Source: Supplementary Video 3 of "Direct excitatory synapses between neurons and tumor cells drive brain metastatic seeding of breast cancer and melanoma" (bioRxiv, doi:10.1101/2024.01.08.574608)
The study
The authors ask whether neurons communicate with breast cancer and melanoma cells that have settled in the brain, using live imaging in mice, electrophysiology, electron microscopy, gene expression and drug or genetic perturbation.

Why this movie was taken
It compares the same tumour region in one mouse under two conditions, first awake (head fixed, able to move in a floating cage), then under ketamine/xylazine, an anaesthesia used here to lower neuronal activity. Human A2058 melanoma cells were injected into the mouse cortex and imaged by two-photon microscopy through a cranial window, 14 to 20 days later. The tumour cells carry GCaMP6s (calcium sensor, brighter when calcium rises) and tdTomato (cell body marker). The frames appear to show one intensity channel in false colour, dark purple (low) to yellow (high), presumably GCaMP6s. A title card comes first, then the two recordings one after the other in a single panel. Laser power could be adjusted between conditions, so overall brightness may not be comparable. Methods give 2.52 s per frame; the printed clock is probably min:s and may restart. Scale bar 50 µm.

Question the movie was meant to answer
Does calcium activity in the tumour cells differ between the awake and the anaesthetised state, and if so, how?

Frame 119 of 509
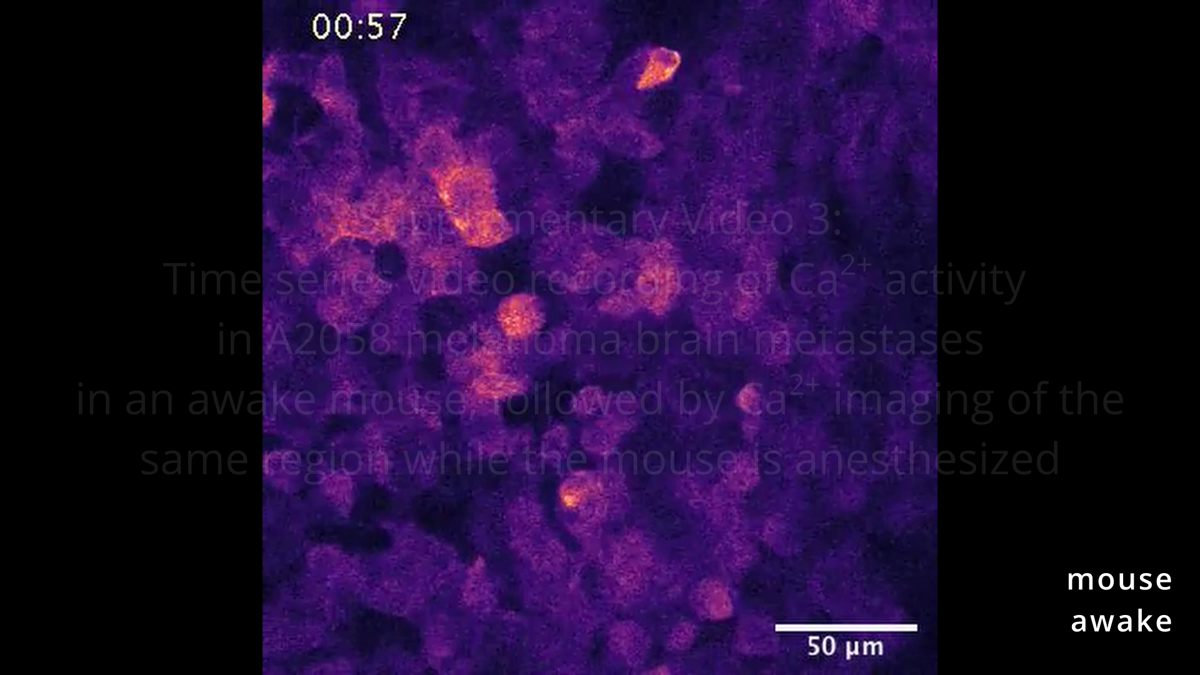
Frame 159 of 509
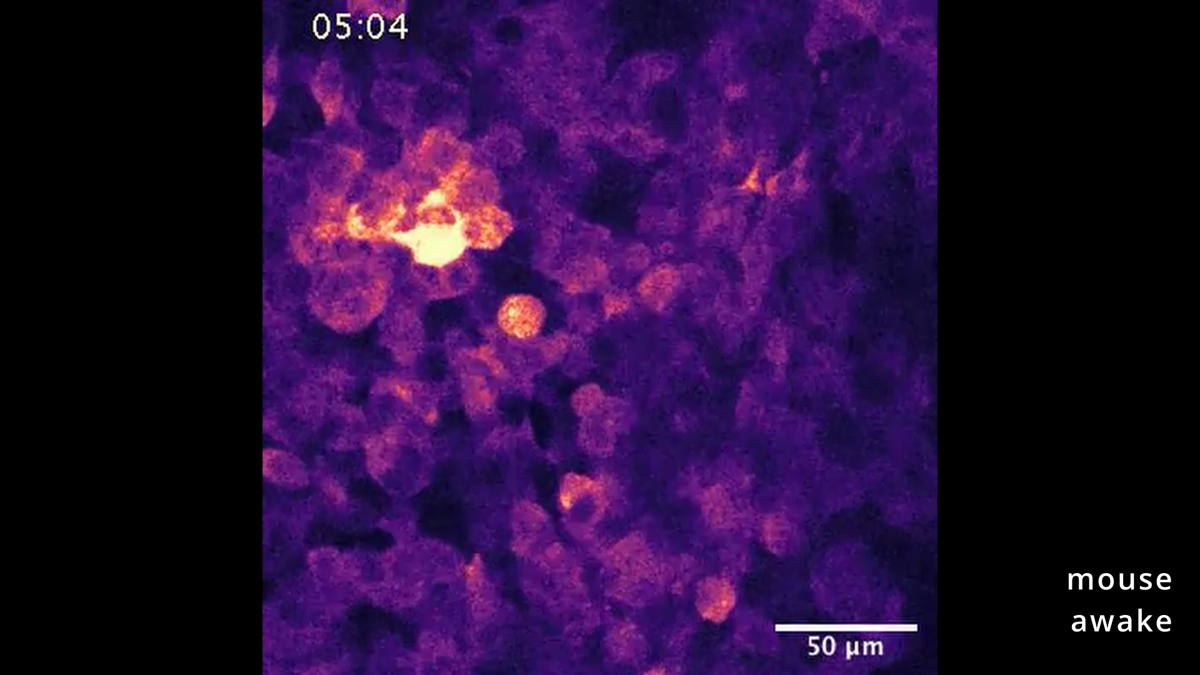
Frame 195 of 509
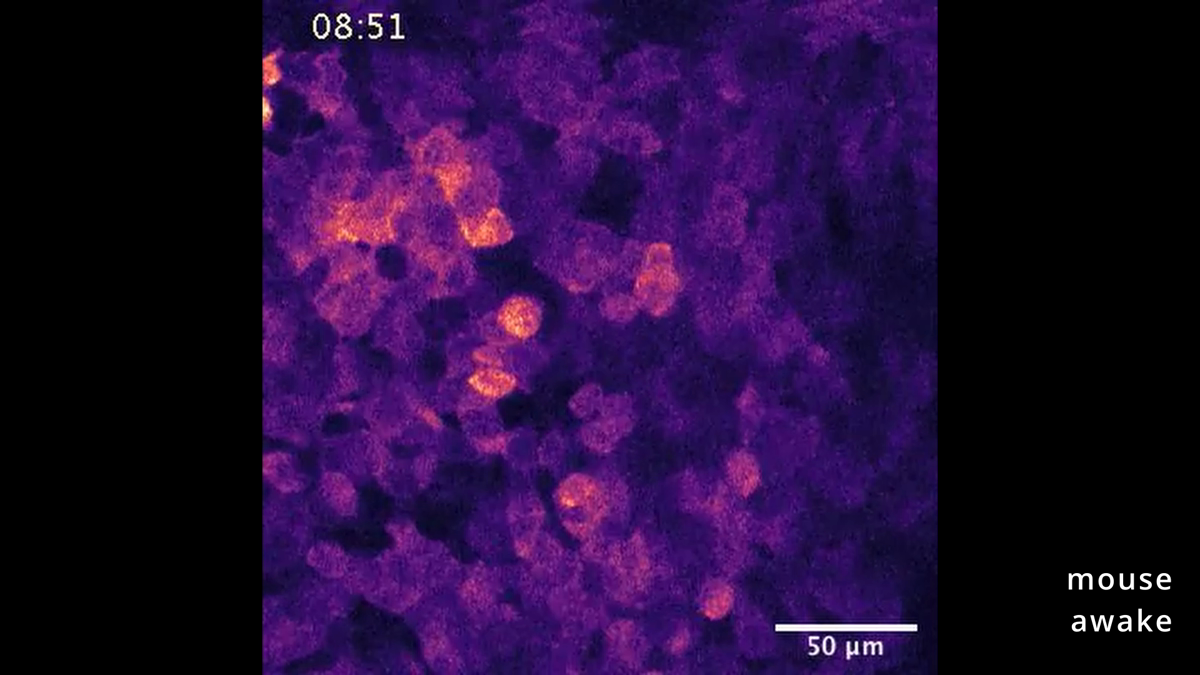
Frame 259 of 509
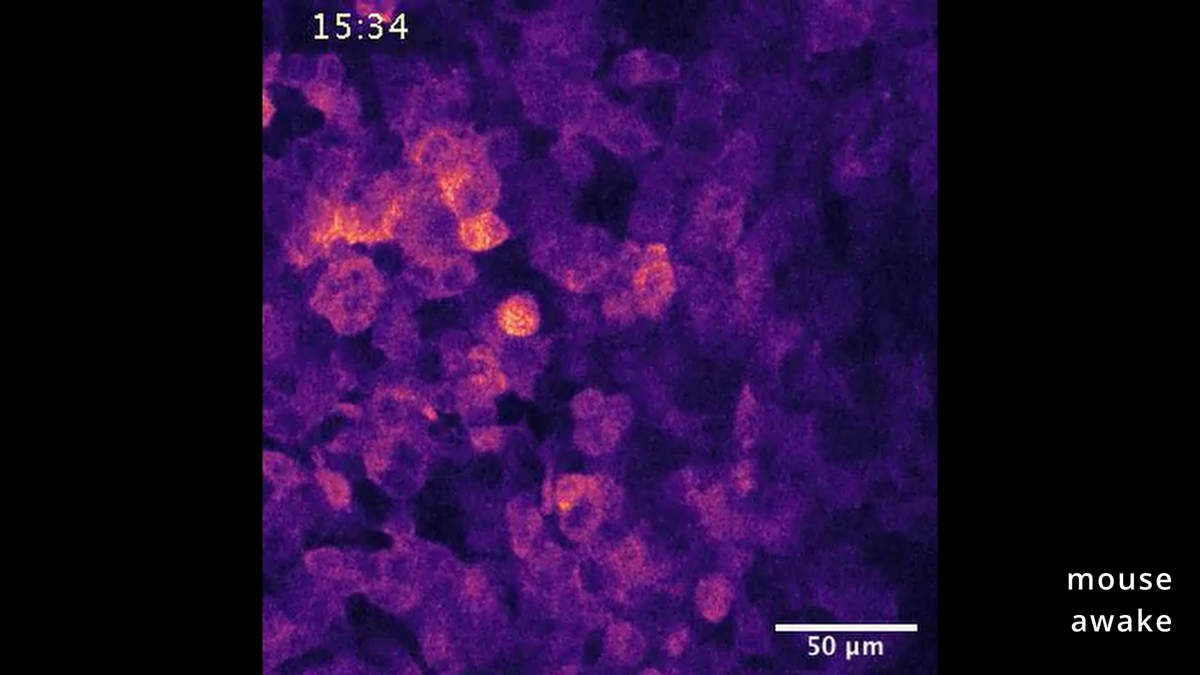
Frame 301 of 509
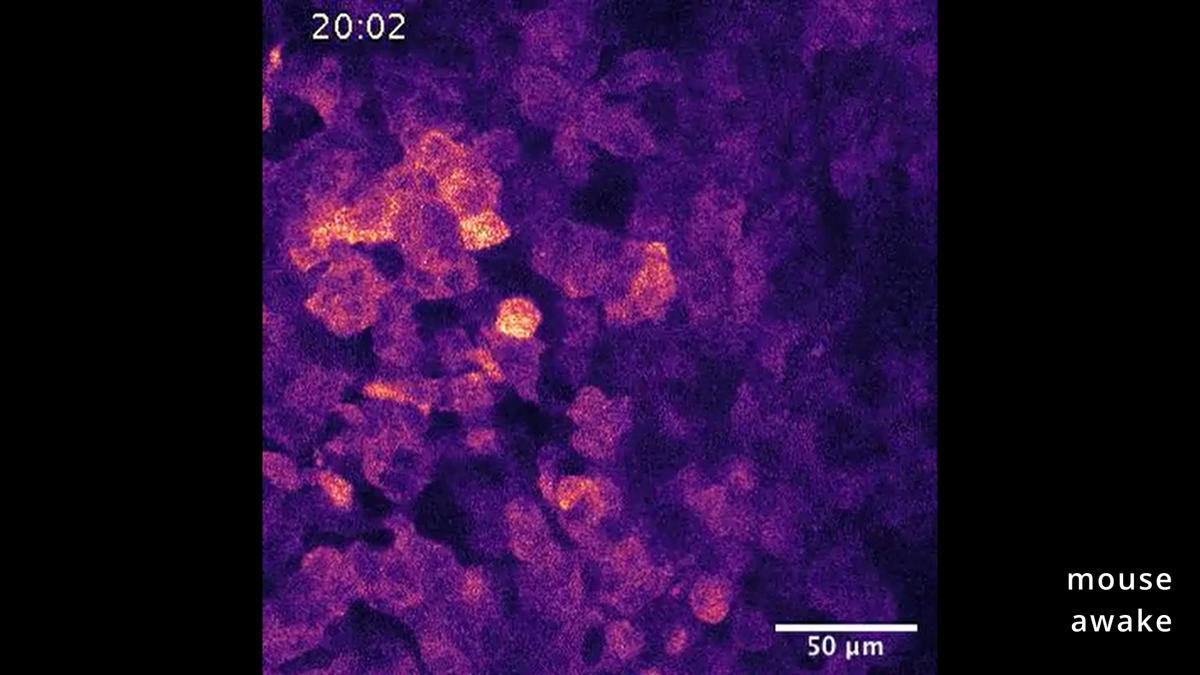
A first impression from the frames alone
Large transients come mostly from small, slender or process-bearing profiles, while the large polygonal tumour cells stay nearly silent. The strongest events (frames 119, 159, 363, 407, weakly 509) light narrow, tapered or branched profiles, often wedged between bigger cells or lying in dark gaps. The large cells with a visible dim nucleus keep a steady level. Inference: calcium excitability may belong to a minority state, such as invasive, process-bearing or perivascular cells, or thin processes may be where input arrives. Thin compartments also have a high surface-to-volume ratio, so the same entry gives a larger rise. Alternatively, they are slices through processes of cells lying mostly out of plane. The contrast holds in both brain states, so it may matter more than the awake/anaesthetised difference.

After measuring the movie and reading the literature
Calcium flashes are often, not always, in slivers
In one tumour region, 13 of 18 strong calcium flashes in the awake mouse and 3 of 3 under anaesthesia lit patches less than 10 µm wide, but the strongest awake flash filled a full-sized cell, and one optical slice cannot show that slender cells are more excitable than large ones.

Two tests this claim needs could not be run: events counted per whole cell in a volume, and identity of the active cells. Outlines blind to activity were not drawn. What follows is one region of one mouse.

The flashes are real. Rises far outnumber falls, and several fill a narrow profile for many frames: a spindle at frame 222, a taper at 354, a spindle at 406, a sliver at 497. Of 18 strong awake events, 13 have footprints under 10 µm wide, but only 5 are elongated; of 3 strong anaesthetised events all 3 are both. So 'small' is supported as a description and 'slender' mainly under anaesthesia.

The contrast with large cells is weaker. The strongest awake flash, frame 159, is a full-sized cell, 25 by 22 µm. The frame 119 wedge is the lit cytoplasm of an ordinary cell with a dark nucleus. The branched profile at 159 is blurred and probably partly out of plane.

Rates depend on the outlines. By hand, 18 of 40 narrow and 5 of 50 wider profiles were active awake, and this held at other thresholds; but some narrow outlines were drawn because they had flashed. Under anaesthesia it is 3 of 32 and 1 of 42, p=0.31. Automatic outlines show no size effect, though they blur slivers into neighbours. Large-cell outlines cover 21% of tumour area and hold 5 of 18 strong events, after adding two that our first list had missed. Most large profiles were quiet (45 of 50 awake), but a preference for slender cells is not established.

The mechanism is untested. If thin geometry amplified calcium entry, thin ends should rise more; in three cells they rose equally or less, with saturation and blur acting against them. In both other calcium movies large nucleated cells flash, and the authors plot this.

The paper shows which profiles flash, including the slender one under anaesthesia, without sorting by shape; its masks are cell bodies. Its electron microscopy shows synapses on cell surfaces and on a thin protrusion, so anatomy does not decide. Rare active cells in glioma and active processes in glia are known.

The likeliest account, at about 0.55, is sparse activity in cells of mixed shape seen through one slice. A volume recording with tdTomato, blind outlines and event rate per whole cell would settle it. The remaining lead is that 3 of 3 strong events under anaesthesia were narrow and long-lasting; the authors' other five regions could test it.

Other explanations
1. A slender or process-bearing cell state is more excitable (about 0.25). For: hand census 18/40 vs 5/50 awake; 3/3 strong anaesthetised events slender. Against: partly post hoc outlines, elongation p=0.16 and 0.09, anaesthetised 3/32 vs 1/42 (p=0.31), only 5/18 awake events elongated, active large cells in 2 of 2 other movies. Untested: state marker, vessel, synapse.
2. Surface-to-volume: thin parts rise more (about 0.1). Measured in three cells: taper body 3.06-3.45, tip 2.62; spindle 3.19 to 1.55 at its end; big awake cell soma 1.4-2.3, processes 0.7-1.35. The prediction failed, but blur and saturation weaken thin ends, so it is not excluded.
3. Haze or slices from out-of-plane cells: true for some, share unknown (about 0.07 as the main cause). Branched profile at 159 and gap profile at 353 have blurred edges (7.5 and 4.4 µm); the spindles and taper do not.
4. Movement or noise (about 0.03 for the named events). Explains rims at 132, 180, 238, 302, not multi-frame profile-filling events.
5. Host cells: not supported, the sensor is carried by the tumour cells; the movie alone cannot prove identity.

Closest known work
Nearest, opened: the source preprint (10.1101/2024.01.08.574608). Same movie and the same sparse active cells; what it leaves is the sorting by profile shape.
PMC10847113 (opened, passages): glioblastoma connectivity; mentions rare pacemaking hub cells. Same: a rare active population. Differs: glioma network, no slender-profile claim.
PMC8806189 (opened, passages): Müller glia have transients in lateral processes, often independent of the stalk. Same: thin parts can be active. Differs: normal glia, subcellular.
PMC5599537 (abstract only): STIM1-dependent calcium entry and podosomes in cancer cell invasion; no in vivo events by shape.
PMC4116495 (abstract only): Orai1-dependent oscillations in oesophageal cancer cells; no shape comparison.
From memory, not opened: neuron-driven unconnected glioblastoma cells. A lead only.
Left as new: a descriptive count of event footprints by width in one melanoma region. Ten keyword searches found no event rate by cell shape in brain metastasis; that is a limited search.

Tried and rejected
Hand census as decisive (p=0.0002): rejected, as several small outlines were placed where events had been seen, some belong to one cell (for example spindle and fragment at frame 222), and two are cut by the frame edge. Automatic outlines as a decisive negative: rejected, they merge slivers and miss profiles invisible at rest; the frame-quality flag also removed frames 352-357, apparently because of the taper event. Area check: the first list omitted two events, corrected from 3/16 to 5/18 by hand. Surface-to-volume test: no thin-end advantage, but limited by saturation. Movement rims at 132, 180, 238, 302. First colour-map attempts failed or used the wrong map. Absolute brightness was not compared between states; durations were noted, not tested.

